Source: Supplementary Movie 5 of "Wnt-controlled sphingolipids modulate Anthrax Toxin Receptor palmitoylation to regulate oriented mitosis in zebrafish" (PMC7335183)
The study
The authors examine how the direction of cell division is set in the dorsal epiblast of gastrulating zebrafish embryos, and test the part played by membrane lipids. They use a mutant and morpholinos for sptlc1, which encodes a subunit of serine palmitoyltransferase, the first enzyme of sphingolipid synthesis.

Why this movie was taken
It belongs to a series comparing sptlc1 genotypes and morpholino treatments. From the order of the series this is most likely the sptlc1+/+ (wild-type sibling) embryo, but the caption does not confirm it. Single panel: dorsal epiblast cells at shield stage (about 6 hpf), live confocal imaging, histone H2A.F/Z-GFP labelling chromatin (grey). Green double-headed arrows were added by the authors to mark division axes, judged from chromosome separation at anaphase; they seem to stay on screen once drawn. Animal pole is up, so the animal-vegetal axis is vertical. The methods give z-stacks every 2 min for about 2-3 h; no clock or scale bar is visible in the frames seen.

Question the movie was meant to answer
How are epiblast cell divisions oriented relative to the animal-vegetal axis in this embryo?

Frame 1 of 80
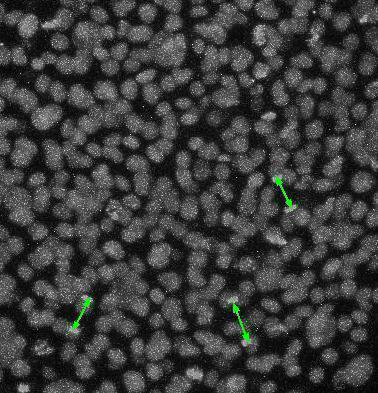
The dorsal epiblast at shield stage is a packed, multilayered sheet that is spreading vegetally by epiboly while cells near the dorsal midline begin to converge and extend. Its cells still divide, and each spindle's angle decides where the two daughters land. Earlier zebrafish work found that dorsal epiblast divisions tend to align with the animal-vegetal axis and need Wnt/planar cell polarity signalling through Dishevelled, so division could help lengthen the tissue. The study asks whether sphingolipids, made through Sptlc1, are also needed, perhaps by organising the membrane where spindle-anchoring proteins act; this embryo is probably the wild-type reference.

H2A.F/Z-GFP shows only chromatin, so spindle direction must be inferred from how the chromosomes part. Most cells are in interphase, with rounded, diffusely labelled nuclei, while a few scattered cells hold compact, bright chromatin, so division here is asynchronous. The largest nuclear profiles may belong to the overlying enveloping layer, or be nuclei overlapping in depth.

Three cells have already separated their chromosomes into paired bright masses, marked by the arrows. All three axes lie roughly 20–30° from animal-vegetal, tilting to either side. That fits an animal-vegetal bias, but three divisions cannot establish one.

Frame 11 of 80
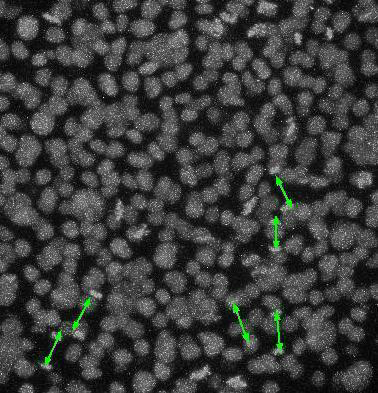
Three more epiblast cells have separated their chromosomes, two almost exactly along the animal-vegetal axis and one about 24° off it, so all six marked divisions now fall within about 30° of that axis. In two of the new divisions the orientation was set before anaphase: the chromosomes sat as a compact plate lying mostly across the animal-vegetal axis, then parted roughly at right angles to it. Dynein pulling on astral microtubules from the cortex probably holds the spindle at this angle, but microtubules are not labelled.

Not every cell is aligned. Near the middle of the field, cells have condensed into new plates, some steeply upright or oblique; these would divide sideways or obliquely unless their spindles turn before anaphase, so they are worth following.

The sheet itself is already converging: its nuclei draw together across the field by about 2% and spread along the animal-vegetal axis by about 1.6%, as expected of convergence and extension. The plates become two well-separated masses within about four frames. At 2 min per frame that would be a slow anaphase, so the frames probably span less.

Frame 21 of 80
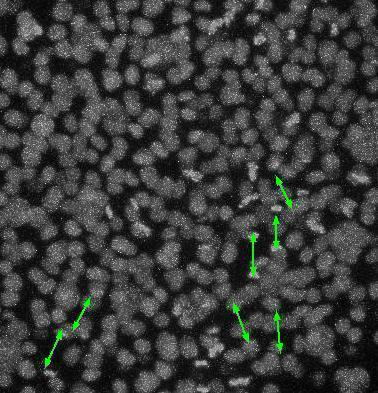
Some epiblast cells are still turning their spindles while in metaphase, so orientation is corrected after the chromosomes have aligned. The steep plate near the middle of the field swings until it lies only about 30° from crosswise, then holds that angle. Its spindle, if at right angles to the plate, has turned toward the animal-vegetal axis. Polarised cortical pulling by dynein is a probable cause; cell shape or neighbour movement could contribute.

Correction is not required for anaphase, however. Left of centre, a cell keeps its almost upright plate and then splits it sideways: its chromosomes first part nearly at right angles to the animal-vegetal axis, and the two masses are still about 75° off it as they draw apart. No arrow marks this division yet.

The seven divisions marked so far all lie within about 30°, the newest almost exactly on the axis. Near the vegetal edge of the field, another unmarked cell has levelled its oblique plate and parted its chromosomes along the axis.

Alignment also varies at metaphase: a further cell has just formed an almost upright plate, and others stay oblique.

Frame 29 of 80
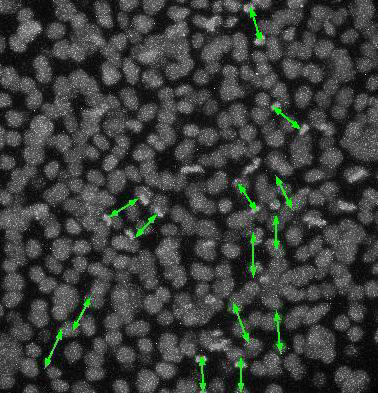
Spindle correction looks incomplete: some epiblast cells enter anaphase while still oblique. Of seven newly marked divisions, three lie within 20° of the animal-vegetal axis, including the vegetal-edge cell noted earlier, but four part at roughly 33–58°. Ten of 14 divisions therefore stay within about 30°, so the bias persists but is looser than the first seven suggested.

The mid-field cell that had turned and then held its plate divides about 33° off axis, close to what that plate predicted. Two other cells with oblique plates also divide roughly at right angles to them. The angle held at anaphase onset therefore predicts most outcomes.

It is not always final. The left-of-centre cell that split sideways has its daughters turn as they move apart, from about 75° to about 62° off axis, so whatever orients the division can still act during anaphase, or neighbours push the elongating cell.

Turning continues in metaphase too. The almost upright plate has swung to about 40–45° from crosswise, and a neighbour's ragged plate has tightened and levelled; neither has divided. Perhaps the polarity cue biases cortical pulling without halting anaphase in misaligned cells, or local cell shape and crowding compete with it.

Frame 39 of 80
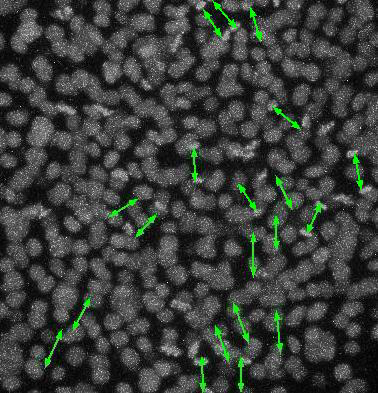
Epiblast spindles keep moving until chromosomes part, and most still end close to the animal-vegetal axis. Six more divisions are marked: four lie within about 25° and two, near the animal edge, at roughly 33–41°. About 14 of 20 now fall within 30°, so the bias holds at the looser level seen last time.

Metaphase movement is a rocking as well as a one-way correction. The crosswise plate near the middle tips, returns towards level, then divides almost exactly along the axis. Another, farther to one side, rocks without yet dividing. Balanced cortical pulling could produce this search. A new, nearly upright plate has swung to about 45°, as others did.

Anaphase can shift the axis either way. One cell's chromosomes first part about 20° off the axis, then the pair tilts to about 30°, perhaps because elongation or neighbours push it. The earlier 40–45° plate settles at about 35° from crosswise and then parts. Its vegetal daughter is clear, while the animal one lies against crowded bright chromatin; the pair sits roughly 20–28° off axis, unmarked so far. Its spindle has thus come from almost sideways to near alignment, most of the way in metaphase.

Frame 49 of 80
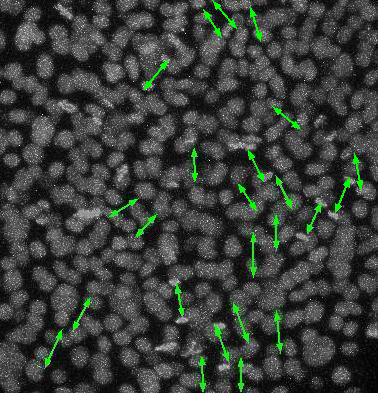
Spindle alignment remains biased but imperfect. Four newly marked divisions lie about 10°, 23°, 28° and 39° from the animal-vegetal axis, so about 17 of 24 now fall within 30°, almost the same proportion as before.

Two cells that already held roughly crosswise plates, one toward the vegetal edge and one to the side, parted their chromosomes near the axis. Spindles that align during metaphase thus usually keep that alignment through anaphase.

Oblique plates give mixed outcomes. One to the side swings partway toward crosswise, steepens briefly, and now appears to be separating about 35° off axis, still unmarked. Near the animal edge, another tips from nearly level to oblique, so motion also carries spindles away from alignment. A third plate, left of centre, stays steep for several frames. Probably the orienting pull is weak enough for cell shape or neighbour crowding to overcome it, though neither membranes nor microtubules are labelled.

Elsewhere, ragged chromatin has tightened into crosswise plates, predicting further animal-vegetal divisions.

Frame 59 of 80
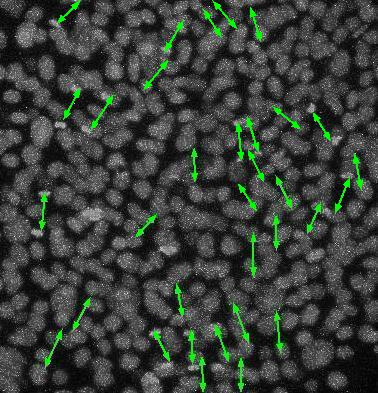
Epiblast cells pass through a burst of anaphases, most set by the plate angle held beforehand. Ten new divisions are marked: six lie within 30° of the animal-vegetal axis, three at or just beyond it (30–33°), and one at about 45°. This makes roughly 23 of 34 within 30°, so the bias persists. The most oblique arrow has vanished, but I still count that division.

The neighbouring crosswise plates right of centre and near the vegetal edge divide at about 3–28°, as predicted. In contrast, the cell near the animal edge that had tipped levels its plate to about 20° from crosswise, yet its chromosomes part at about 30° and the pair tilts to 40–45° as it separates. Anaphase can therefore turn a spindle away from the axis, although one daughter lies at the edge of the field, which makes the angle less certain.

One daughter pair near the lateral edge of the field moves apart quickly, then stays separated with its axis almost unchanged, as expected if anaphase elongation extends an already set spindle. The steep plate left of centre tightens, swings to about 28° from crosswise and rocks back to about 36°. It then blurs, as other plates here do when their chromosomes start to part, but its daughters are not yet resolved.

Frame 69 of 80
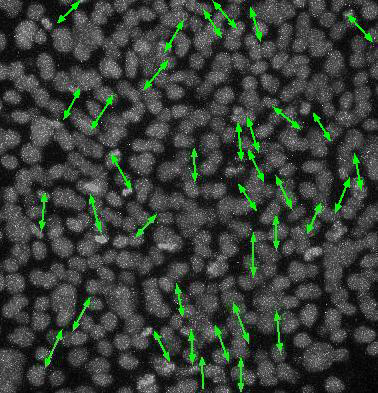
Division slows after the last burst, but the animal-vegetal bias holds. Three epiblast cells newly part their chromosomes, at about 16°, 29° and 43° from that axis, so roughly 25 of 37 divisions now lie within 30°. Random in-plane axes would put only about a third there.

The cell left of centre that held a nearly crosswise plate splits it into two close, parallel bands, which move apart within a few frames and then hold their spacing and axis, as expected of an already set spindle. The 29° division beside it is the cell whose plate was once steep, then swung to about 30°: its daughters part at roughly 22–26°, close to that last plate, so turning in metaphase brought a misaligned spindle within the bias. Its animal daughter overlaps an already bright nucleus, which makes the angle approximate. The 43° cell, at the animal edge, again divides obliquely, although its plate could not be resolved beforehand.

Another crosswise plate near mid-field stays undivided throughout while levelling slightly, so metaphase length varies, or its spindle checkpoint is not yet satisfied. Several earlier daughters have dimmed and rounded as chromatin decondenses, probably re-entering interphase.

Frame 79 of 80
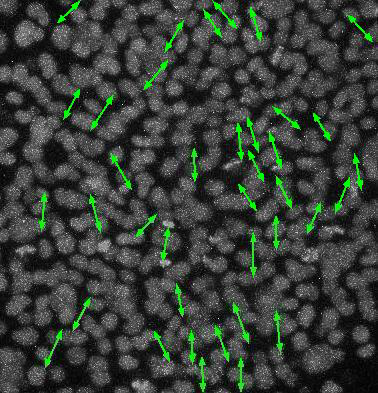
Epiblast divisions end the sequence with their animal-vegetal bias intact. The cell just vegetal of the field's centre splits its crosswise plate within a few frames into compact daughter masses about 10° off the axis, and they hold that angle as they separate. A second cell, right of centre, divides at about 16°. That makes roughly 27 of 39 divisions within 30°, a loose preference rather than strict alignment.

Other spindles are still moving. The plate just right of centre levels, then tips to about 20–25° from crosswise without dividing, so nearing alignment does not itself trigger anaphase. Toward the lateral edge, compact chromatin opens into a rosette, either a prometaphase ring or a plate seen end-on; the latter would mean a spindle pointing through the sheet's depth, which in-plane arrows would miss. New crosswise plates at both sides suggest further axial divisions.

This supports oriented division here, but sphingolipid dependence requires comparison with sptlc1-deficient embryos.

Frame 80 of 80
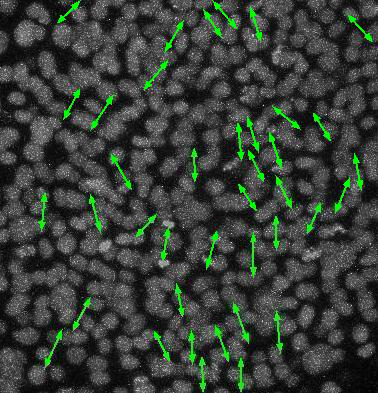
The epiblast completes one more animal-vegetally biased division as the sequence ends. A cell just vegetal of the field's centre, whose chromatin had already resolved into two small masses in the previous frame, is now marked about 15° off the axis. Roughly 28 of 40 divisions thus lie within 30°, against about 13 expected for random in-plane axes. The rest are mostly oblique, and no marked axis is more than about 60° off.

The compact daughters beside it barely change spacing or angle, so the fast part of their anaphase is over. To the right, ragged chromatin has tightened into a bar about 20° from crosswise, as expected if prometaphase chromosomes are congressing; its division falls outside the record. The plate right of centre blurs without resolvable daughters, so its outcome stays unknown.

Overall, spindles probably receive a polarity bias that favours axial division but does not gate anaphase. Whether sphingolipids support that bias cannot be judged from this embryo alone.

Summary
The dorsal epiblast keeps dividing during gastrulation, and spindle angle sets where daughter cells land. From other work, polarity signalling orients these spindles; the authors' earlier work, as described in their supplement, has them start at random and then rotate in directed episodes as F-actin and Antxr2a caps form. Only chromatin is labelled here, so forces are inferred.

Meanwhile the tissue converges and extends: tracked nuclei draw together across the field by about 11% and spread animal-vegetally by about 9% over the movie. I give times in frames. Eighty stacks at 2 min would span 2.6 h, but plates lasting ten or more frames, about 40 marked divisions among some 290 visible nuclei, and nuclei moving less than two diameters suggest a shorter interval.

Divisions were asynchronous. Three were marked at frame 1 and seven by frame 21, all within 30° of the animal-vegetal axis. One unmarked cell had already split almost sideways by frame 19. By frame 29 about 10 of 14 lay within 30°. A burst added ten between frames 50 and 59; the total reached 40.

Metaphase plates often swung or rocked, toward and away from crosswise. Chromosomes usually parted near right angles to the last plate, but a few pairs turned a further 10–25° while separating, so anaphase onset largely, not wholly, fixed the outcome.

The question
Epiblast divisions are biased toward the animal-vegetal axis, but loosely. About 28 of 40 lie within 30°, where random in-plane axes would give about 13. Most others lie at 30–51°; the most oblique arrow is about 58°, on the cell that first split almost sideways, and is later removed.

Frames 49, 69 and 80 show the accumulated axes, and frames 17–29 show plates turning or dividing while oblique. For comparison, Supplementary Movie 7 shows what lost bias looks like: nine of 26 resolved axes within 30° and ten beyond 60°; its genotype is not known to me. Supplementary Movie 8 is this same recording, cropped and re-marked: 20 of 27 resolved axes lie within 30°, so the scoring is repeatable, but it is not a second embryo. Genotype is inferred, authors chose the divisions, and depth is unmeasured. This movie cannot show that sphingolipids are needed.

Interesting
1. Oblique divisions cluster near the animal edge: nine of the 11 most animal divisions exceed 30° (two barely), against three of 29 elsewhere. These 11 axes also fan inward toward the animal pole, tilt rising with distance from the middle of the field (r about 0.86). Measured against fitted lines converging just beyond the animal edge, 33 of 40 fall within 30°, better than shuffled axes. Cells may follow local meridians or a polarity or stretch field, rather than aligning poorly. The pattern is clear, the cause a guess. Remeasure angles on the curved embryo surface, with membranes and Prickle labelled.

2. Spindles rock, anaphase proceeds in oblique cells, and some pairs keep turning: one from nearly 90° to about 62° off axis, two others farther away from the axis. The cue may bias cortical pulling without gating anaphase. I am confident of the motion, less of its cause. Image microtubules, membranes and the actin cap faster, and perturb dynein or Dishevelled. Whether such orientation helps lengthen the axis remains unresolved (PMC5319674).

3. One cell's chromatin opened into a rosette from about frame 73, either prometaphase or a plate seen end-on. The latter would mean division through the tissue's depth, affecting layering. Confidence is low; tracking spindle poles in the original z-stacks would decide.

